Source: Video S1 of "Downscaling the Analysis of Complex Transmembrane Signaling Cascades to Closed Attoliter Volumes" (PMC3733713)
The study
The authors work with small pieces of plasma membrane and cytosol from live mammalian cells, obtained with the drug cytochalasin B or with an optical tweezer, and use fluorescence microscopy to study G-protein-coupled receptor signalling in them.

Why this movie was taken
It documents the optical tweezer procedure on live cultured human HEK cells (HEK293T) expressing the adenosine A2A receptor fused to YFP. It is a single-panel, greyscale transmission (brightfield) movie from a CCD camera, so the YFP is not seen. A 1064 nm infrared trapping laser is focused through a 100x oil objective onto the cell surface, and the sample is moved with a joystick-controlled motorized stage, so cells can shift across the field during the movie. The trap itself is not labelled in the frames. The text does not say outright whether these cells also received cytochalasin B. Frame interval and scale are not given; the only mark is a small camera logo in the lower right corner.

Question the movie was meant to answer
What happens at the cell surface when the laser trap is focused on it and the stage is moved?

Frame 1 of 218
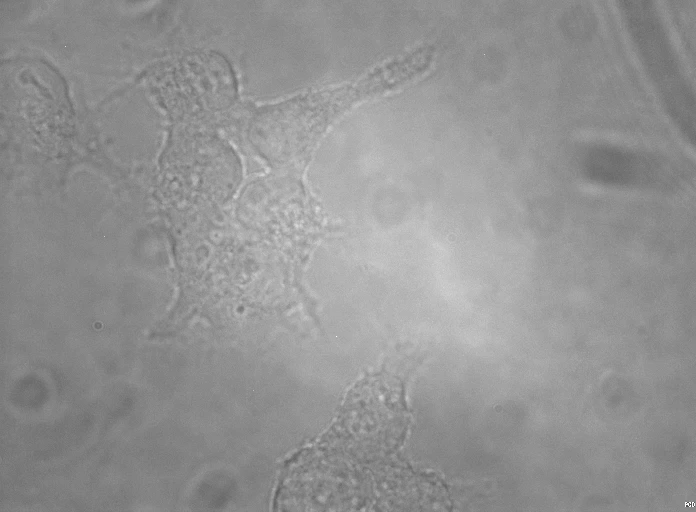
These are living HEK293T cells, a human embryonic kidney line, spread on glass and joined in small clusters. Each cell is bounded by a lipid bilayer carrying the A2A receptor-YFP fusion, which is invisible here because the contrast comes only from refractive index differences. In cells generally, a cortex of actin and myosin is tethered to the bilayer by linkers such as ezrin, and this attachment sets how easily membrane can be pulled away. A2A normally couples to Gs, which stimulates adenylyl cyclase to make cAMP, so a detached piece of membrane with cytosol could carry much of that pathway.

The experiment asks whether the optical force of a focused infrared laser, with the stage moving the cell away, can overcome membrane tension and cortical adhesion and draw out such a piece.

For now the cells look intact and adherent. The main cluster is flattened, its cytoplasm grainy with organelles and vesicles, with smooth rounded areas that are probably nuclei. Neighbours meet closely but leave a small angular gap between them, and one cell extends a long, thick process. Fine projections, probably retraction fibres or filopodia, anchor the margins. I see no clear tether or detached vesicle attributable to the trap, so this serves as the baseline.

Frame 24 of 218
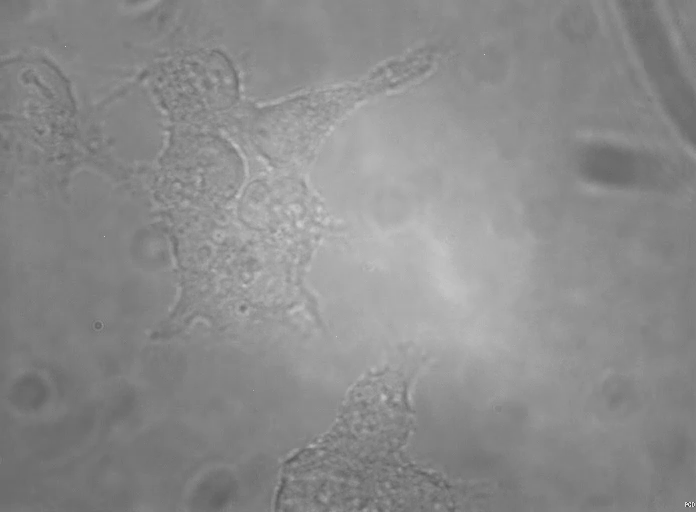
The cluster stays spread and attached, and no membrane is visibly pulled from any cell, so cortex and adhesions are still holding the surface in place. The whole group moves only slightly, more like the first hint of stage motion than a deliberate pull.

The clearest change is optical. The small angular gap between neighbours keeps its triangular shape and size, but one of its borders loses contrast, while a rounded outline, probably the nucleus, sharpens in the cell just below it and internal detail of the separate lower cells fades. The focal plane has therefore probably shifted. The bordering margins are not advancing on each other, so there is no sign that actin-driven protrusion or new cadherin contact is closing the junction.

The long process and fine marginal projections persist, with no blebbing or rounding up, so I see no overt sign of damage.

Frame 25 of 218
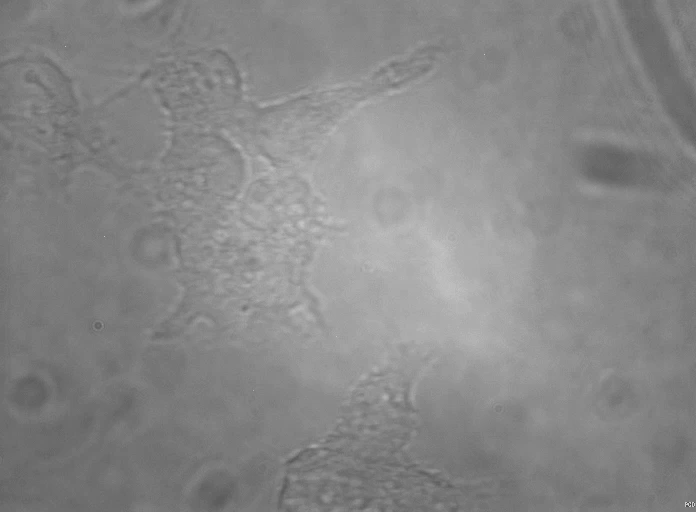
The cells make no visible change of their own in this single frame step; the stage carries them. The main cluster, its long process and the separate lower cells all shift slightly in the same direction, and organelles smear along that line. Active migration would not move unconnected cells together like this. The cells keep their outlines as they move, so their adhesions to the glass are holding, and no tether or bleb is drawn from the surface.

The rounded, probably nuclear outline and a dark vesicle soften, while thin fibres and marginal projections lying near the direction of travel stand out. Motion smear alone would do most of this, because it blurs structures across the movement and spares those along it, so the projections need not have grown. The angular gap between neighbours keeps its size, so the junction is not remodelling.

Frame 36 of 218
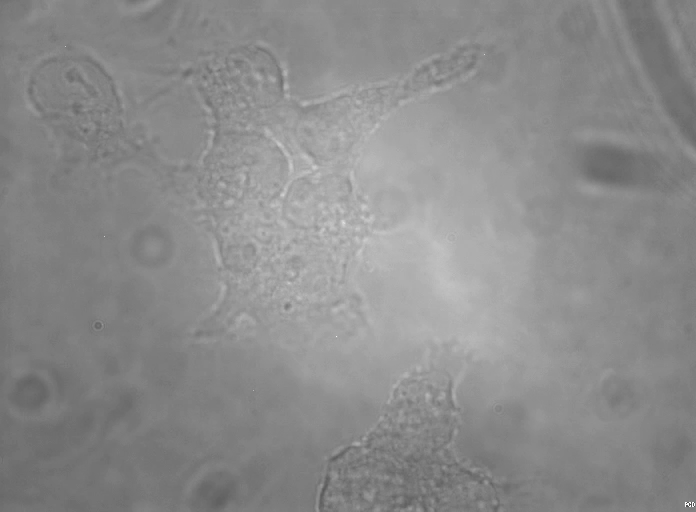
The cells ride passively with the stage and come through the move intact. The cluster, its neighbour and the separate lower cells travel the same distance in the same direction, with organelles smeared along that line at first and sharp again as the motion slows. Focal adhesions probably hold them to the glass, while cell-cell contacts and the thin strands to the neighbour also persist.

As the cells settle, the smooth, probably nuclear regions and the granular cytoplasm around them become clear, partly because the smear ends and partly because focus has probably changed. The angular gap comes through open, with crisp borders and no obvious change of shape, so the junctions around it were not pulled apart by the move.

A faint thin line leaves the cluster's free margin near a group of vesicles. It could be a pulled tether, but projections were already there, so a filopodium or retraction fibre is as likely. I see no bleb or detached vesicle, hence no sign yet that the trap has overcome membrane-cortex attachment.

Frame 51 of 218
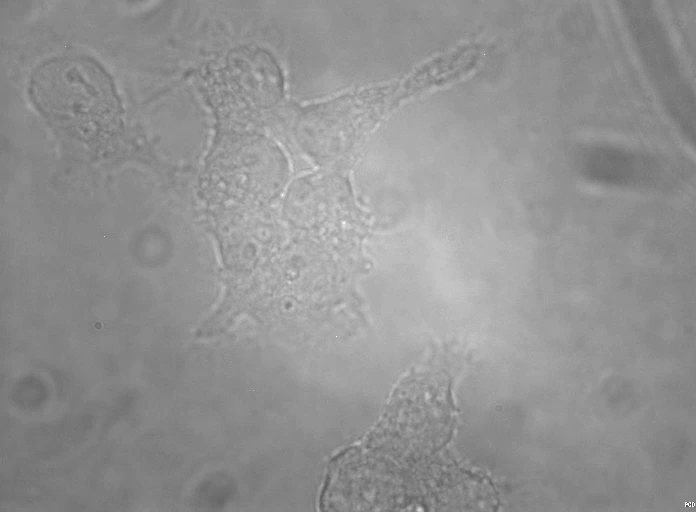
The cells hold still on the glass, and their margins neither advance nor retract noticeably. With the stage essentially at rest, nothing is pulling the surface away from a fixed trap, so cortex and adhesions are not being tested here.

What emerges is the cells' basal architecture. Fine fibres sharpen around the upper cell and at the tip of the separate lower cell, while the angular gap and the cytoplasmic vesicles gain contrast. Because unconnected cells change together, focus has probably moved back toward the glass, and the fibres need not have grown. They are probably retraction fibres or filopodia, which in other adherent cells are actin-filled membrane extensions.

The faint line at the cluster's free margin stays put without lengthening, which weakens the idea that it is a pulled tether. A small round body on that margin becomes clearer; it was faintly present before, so it is probably a surface vesicle or small protrusion, not newly extracted membrane.

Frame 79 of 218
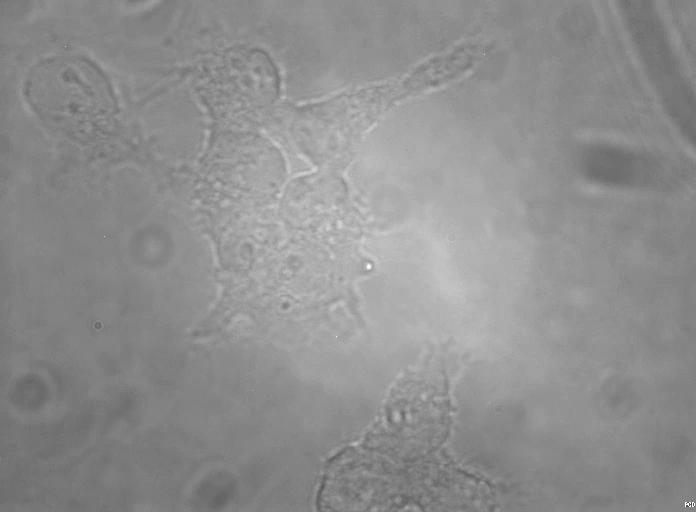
The trap has probably engaged the cluster's surface, taking hold of the small round body on its free margin. This body, which sits inside a rounded lobe of the margin, nearly triples in brightness between frames 65 and 69 while neighbouring structures barely change, so focus alone is a poor explanation. Either the optical force has drawn a refractile, membrane-bounded protrusion into the beam, or some of the brightness is laser light it scatters.

By frame 79 the cells and their organelles have begun a small shared shift with the stage, yet the body stays almost where it was. That lag fits a fixed trap holding it as the cell moves away, and makes it a likelier pulling target than I judged at frame 51. The displacement is tiny, though, and the lobe around the body is not yet visibly stretched.

The pull would load the bilayer and its links to cortical actin, but I see no tether or detachment. Meanwhile a separate refractile, round object glides steadily across the lower cell, changing its look as it goes. The cell's own organelles and outline do not travel with it, so it is probably a free vesicle or particle drifting over the cell.

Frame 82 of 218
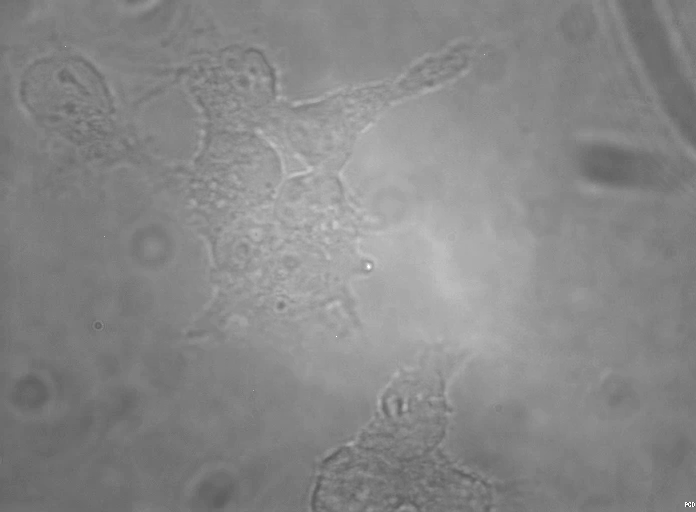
The trap now appears to be deforming the cell surface, stretching a small part of the margin outward as the stage carries the cell away. Vesicles, cell junctions and the separate lower cells drift steadily in one direction, while the bright body stays fixed, so the lag seen at frame 79 grows. A stationary laser spot alone would also stay put, but the rounded lobe that already capped the body before the move now lengthens with it while its flanks recede with the cell, which favours a real mechanical hold.

The body remains joined to the cell by this short, broad lobe. The pull is probably shared between membrane tension and the cortical actin beneath, with linkers still holding the two together. In other tether experiments, a thin membrane tube forms once the bilayer separates locally from the cortex; I see no such tube or any detachment yet. The rest of the cluster travels without obvious distortion, so the deformation is local and the cell's adhesions to the glass are holding.

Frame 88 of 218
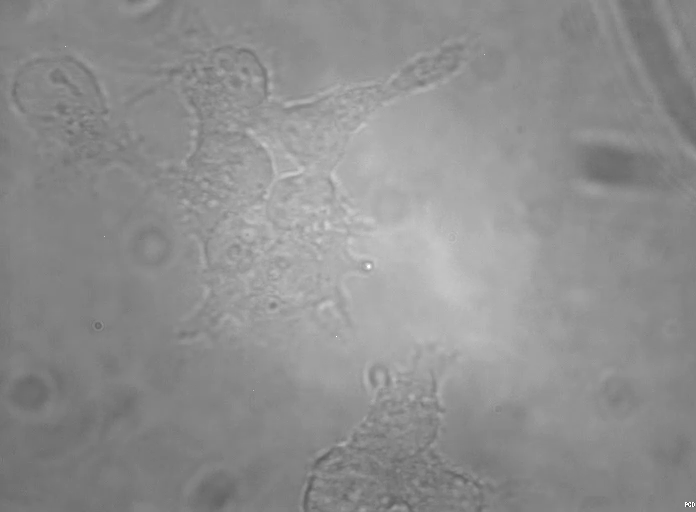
The trap is now drawing the held surface out into a short, tapering protrusion. As the stage carries the cluster steadily away, the bright body stays put, and the margin on either side of it recedes with the cell. The lobe of frame 82 thus becomes a narrower neck with concave flanks, still continuous with the cell. This gradual stretching strengthens the case for a mechanical hold. The broad base suggests that cytosol, and probably some cortex, is following the membrane; in tether experiments, bare bilayer usually forms a much thinner tube. If these cells received cytochalasin B, a weakened actin cortex would make such yielding easier. The neck has not visibly pinched off.

The object drifting over the separate lower cell now slides past that cell's margin and shows as a complete ring outside it. The cell's edge behind it keeps its shape, with no stalk or dent. It is therefore probably a free vesicle or particle carried in the medium, and not a bleb produced by the cell.

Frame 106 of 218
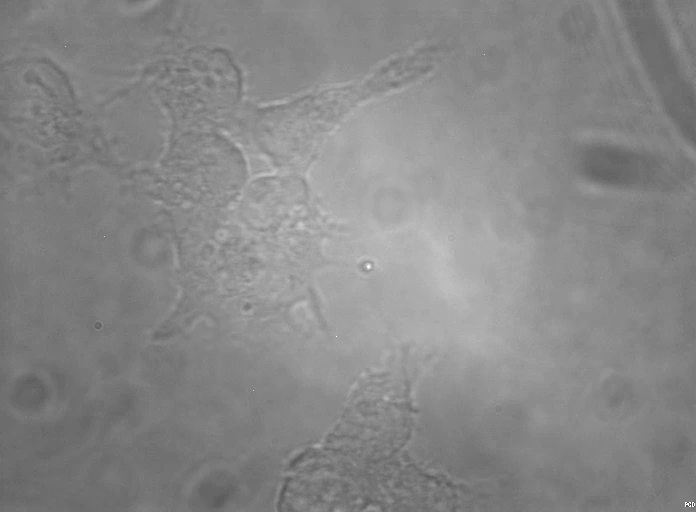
The held surface appears to have yielded from a broad neck into a thin tether, with a small rounded body at its end. As the stage carries the cells steadily away, the body stays fixed in the presumed trap and its distance from the margin grows. The neck is still a cone at frame 94, narrows to a strand by about frame 100, and by frame 106 a faint line runs from a tapered base on the margin to the body, so the two are still joined.

This fits bilayer separating from its cortical linkers and flowing into a tube, while the wider, cortex-supported base recedes with the cell. The tube need not be bare membrane: tethers pulled from several brain cell types and macrophages contained F-actin [PMC3701085]. The dark-rimmed body is probably a membrane-bounded packet that may contain cytosol. The cell body stays spread and unblebbed.

The free ring beside the lower cell blurs and disappears by about frame 96, probably as it drifts out of the focal plane.

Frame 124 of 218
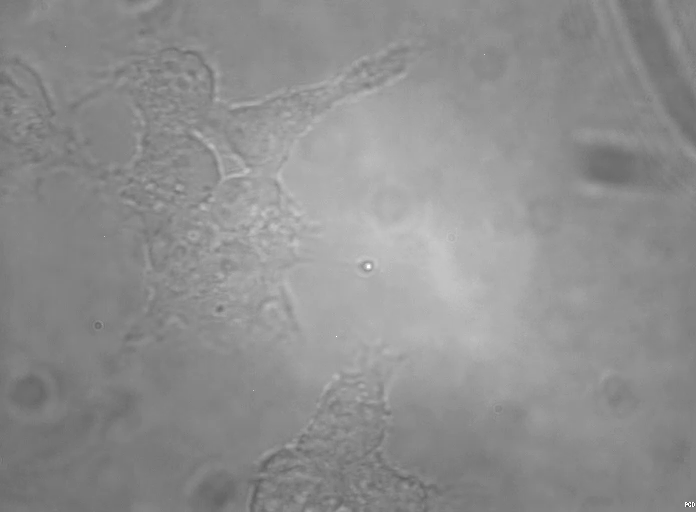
The tether appears to be lengthening while it still connects the trapped body to the cell. The stage carries the cluster steadily away and the body stays fixed, so the space between body and margin grows by more than half. A very faint line still spans most of it, arising from a slightly tapered base at the margin. This makes an intact tether more likely than a broken one, although the line is close to the limit of brightfield visibility.

The body does not visibly shrink, so the added tube membrane is probably flowing in from the cell. In other tether experiments, surface folds and membrane freed from cortical linkers supply such growth, and force stays nearly constant until that reserve runs low. I see no recoil, snapping or bead formation along the line.

The cell's margin and junctions are not visibly dragged toward the trap, so adhesions and cortex still hold the bulk of the cell. Fading at its lower edge, with clearer vesicles elsewhere, is probably a focus shift.

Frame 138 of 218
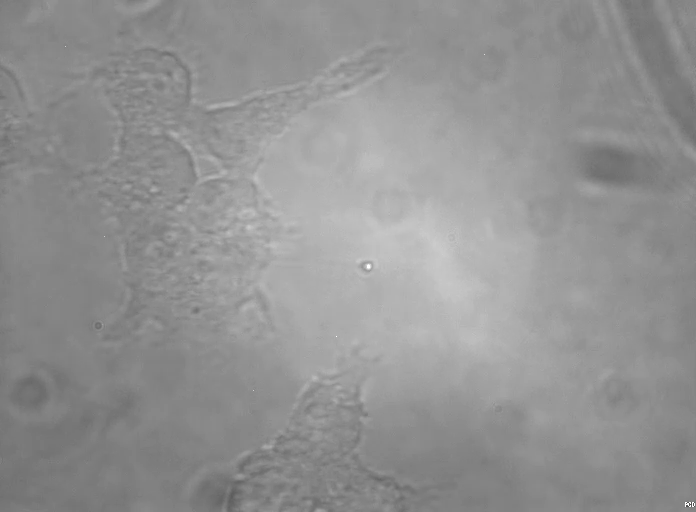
The tether appears to be still intact and still lengthening. The stage carries the cluster steadily away while the trapped body holds its position, so the distance between body and margin grows by roughly another quarter to third. A thin straight line can be followed from the margin almost to the body. Near the body it is about as distinct as at frame 124, so the tube shows no obvious thickening or thinning there as it extends. Its straightness fits a membrane tube under tension; a severed one would be expected to retract or slacken.

The body keeps about the same size, which again suggests that the cell supplies most of the new tube membrane, either from surface folds or by lipid flowing past cortex-anchored proteins. The margin at the tether's base is not pulled into a wider cone, so the load probably stays very local. Junctions, the angular gap and the long process travel undistorted, and I see no blebbing. The packet is therefore displaced but not yet visibly separated from its parent cell.

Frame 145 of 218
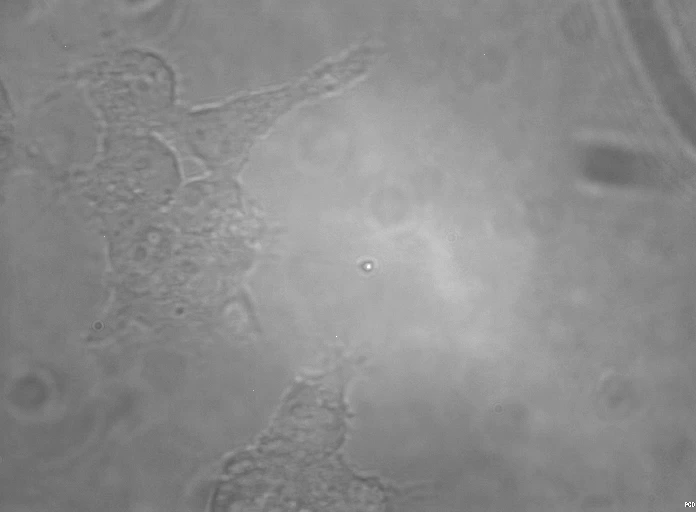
The trapped packet is still tethered to its parent cell as it is drawn farther out. The stage carries the cells onward, a little faster per frame than at frame 124, while the body stays fixed, adding roughly another sixth to the distance between body and margin. A very faint, straight line still spans that distance, about as distinct as at frame 138, although it is easily lost to the eye against the uneven background. Ring-shaped vesicles or nuclear structures sharpen within the cluster over the same interval, so focus has probably moved somewhat within the cell bodies.

The body keeps its size and shows no sudden shift, and the line shows no slack or beading. The cell is therefore probably still feeding membrane into the tube, and the pull is being met without a visible rise in load on the packet. The cluster's margin is not drawn into a cone, and its junctions and long process remain undistorted, so the surrounding cortex and adhesions are withstanding the load.

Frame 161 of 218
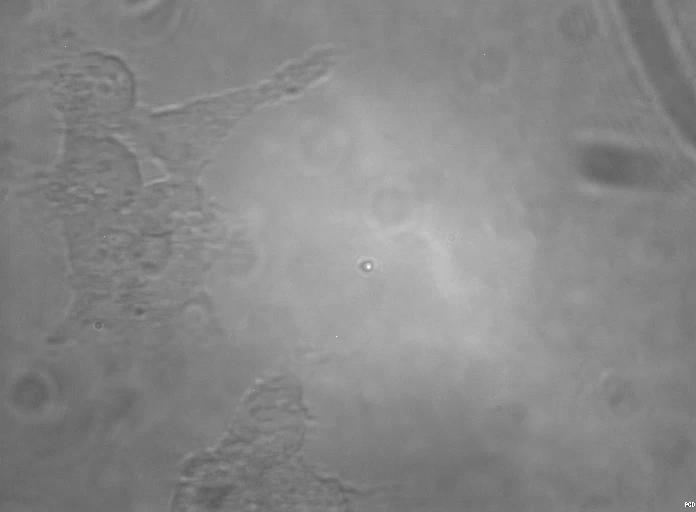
The trapped packet stays in place and its tether is still being paid out, as the stage carries the parent cell away and the span between body and margin grows by roughly another third, to about ten times the body's own width. A straight, very faint line still crosses the span, fainter than at frame 145. The cluster's near margin and the tip of the separate lower cell fade together while a rounded, probably nuclear outline emerges deeper in the cluster, so a focus shift probably accounts for some of the line's fading; a thinner tube would do the same.

The cells now move about twice as far per frame as at frame 124, yet the body neither shrinks nor shifts abruptly. Tethers pulled from neurons and glia have radii of only about 50 to 90 nanometres [PMC3701085], so even a long one costs little membrane. That would fit the cluster's unchanged shape: junctions, angular gap and long process ride along undistorted, with no blebbing, so its adhesions are holding.

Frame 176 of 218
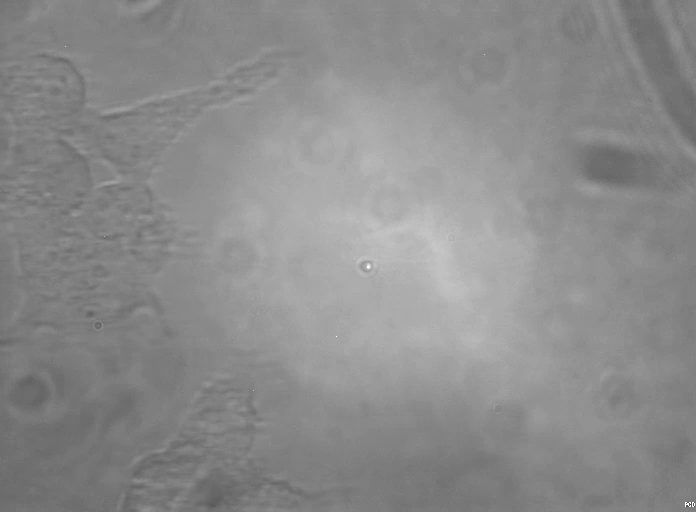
The packet is probably still leashed to its parent cell, by a tether now at the very limit of visibility. The cells ride away faster, moving about three times as far per frame as at frame 124, and widen the span between body and margin by roughly another third. A straight, extremely faint line still runs from the margin to the body, and its angle flattens as the cell recedes, as a line anchored at both ends should. The body keeps its position and size.

The tether therefore probably survives both the greater length and the faster pull. In cells generally, membrane held in folds and other reservoirs can supply such growth; in epithelial cells, how firmly ezrin links membrane to cortex helps set membrane tension [PMC4592969]. As long as the tube is open, the packet's membrane and cytosol are continuous with the cell's, although so narrow a neck would restrict exchange.

The cluster's junctions, angular gap and long process travel undistorted, with no recoil or new blebbing. The softened organelles mostly reflect stage motion and focus.

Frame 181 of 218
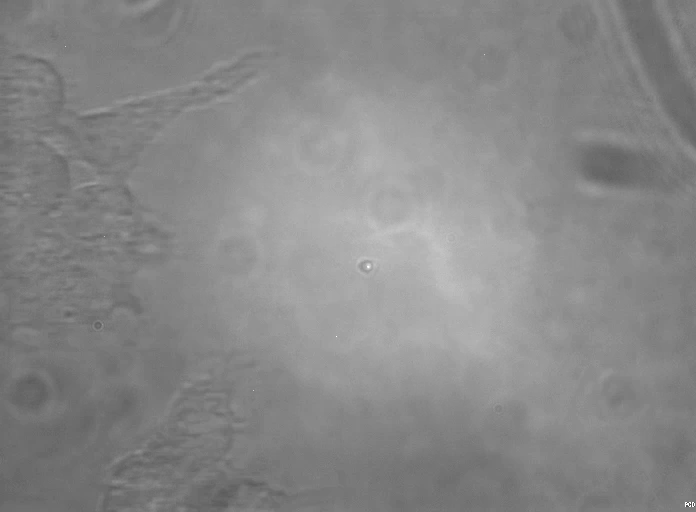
The packet keeps its place in the presumed trap as its parent cell is carried further off, with no visible step toward separation. The cluster and the separate lower cell move together at a nearly even pace, adding roughly a tenth to the span between body and margin. Only a trace of the tether line remains, just above the background across consecutive frames and hardly visible in any one of them. The short streaks at the cluster's near margin are probably surface projections smeared by stage motion, but one lies on the tether's line and is probably its base.

The body does not shift toward the cell as the span grows. The tether's pull is therefore not rising enough to displace the packet visibly, as expected while membrane still flows freely into a tube. The fading line could mean defocus, further thinning or approaching failure, and this interval does not decide between them.

The angular gap, junctions and long process keep their shape, so the cells' adhesions still hold.

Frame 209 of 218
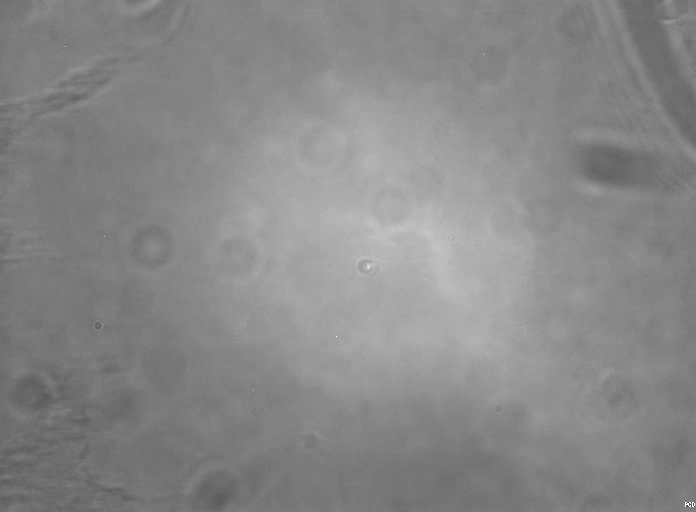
The trapped packet has now been carried far enough from its parent cell to behave as an isolated piece, although its separation is still inferred. The cells ride away still faster until most of the cluster has left view, stretching the span to the packet by about two thirds, to more than twenty packet widths. The packet stays in place and keeps its outline, so it is neither being drawn back nor visibly drained into a tether. Its bright core dims, however, and now sits toward the edge away from the cell. A focus change or the packet settling differently in the trap could do this.

The tether is lost from the packet's end first: by about frame 185 no line can be followed to the packet, while a fine straight streak still trails from the receding margin on the tether's path until about frame 199. It could be the tether's remaining visible part or a severed remnant; the other streaks there are probably filopodia or retraction fibres. I see no recoil. The stationary ring uncovered beside the cluster is an optical artefact, not a second released vesicle.

The long process keeps its shape, suggesting its adhesions hold. If sealed, the packet could enclose receptors and cytosolic signalling proteins, but brightfield cannot show these.

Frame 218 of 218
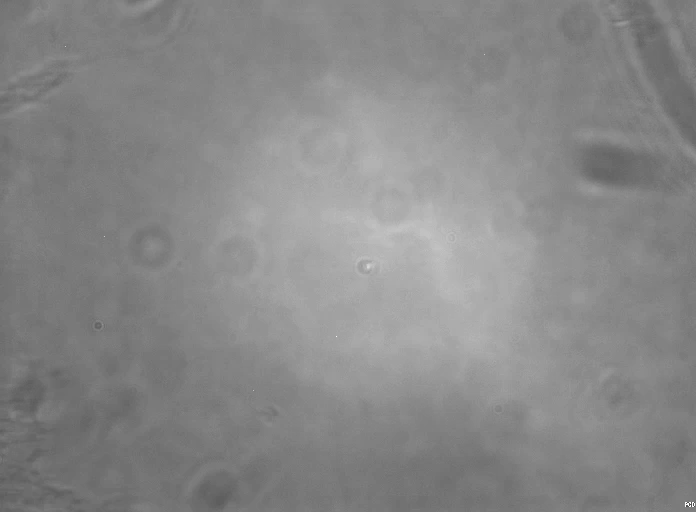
The packet ends the movie held alone in the trap, a small membrane-bounded piece that has probably been cut off from its parent cell. The cells still ride away, by about two to three more packet widths, and the trailing projections leave view without reaching toward the packet. It keeps its place and nearly its outline, with no jump or collapse, although its bright core fades further, probably through focus or a changed position along the beam.

A loose particle below it drifts at an angle to the cells' motion, so unattached objects here do wander. The packet does not, which supports active trapping.

Over the whole movie, the pull first stretched a small lobe of the surface, then thinned its neck into a tether that lengthened many-fold and was still traceable to the packet at about frame 176 before fading. Membrane-cortex attachment therefore probably yielded locally while adhesions held the cells to the glass. I never saw the tether break, so separation and resealing remain inferred, and brightfield cannot show whether the packet carries A2A receptors, G proteins or cyclase. Receptor fluorescence and a cAMP response would be needed for that.

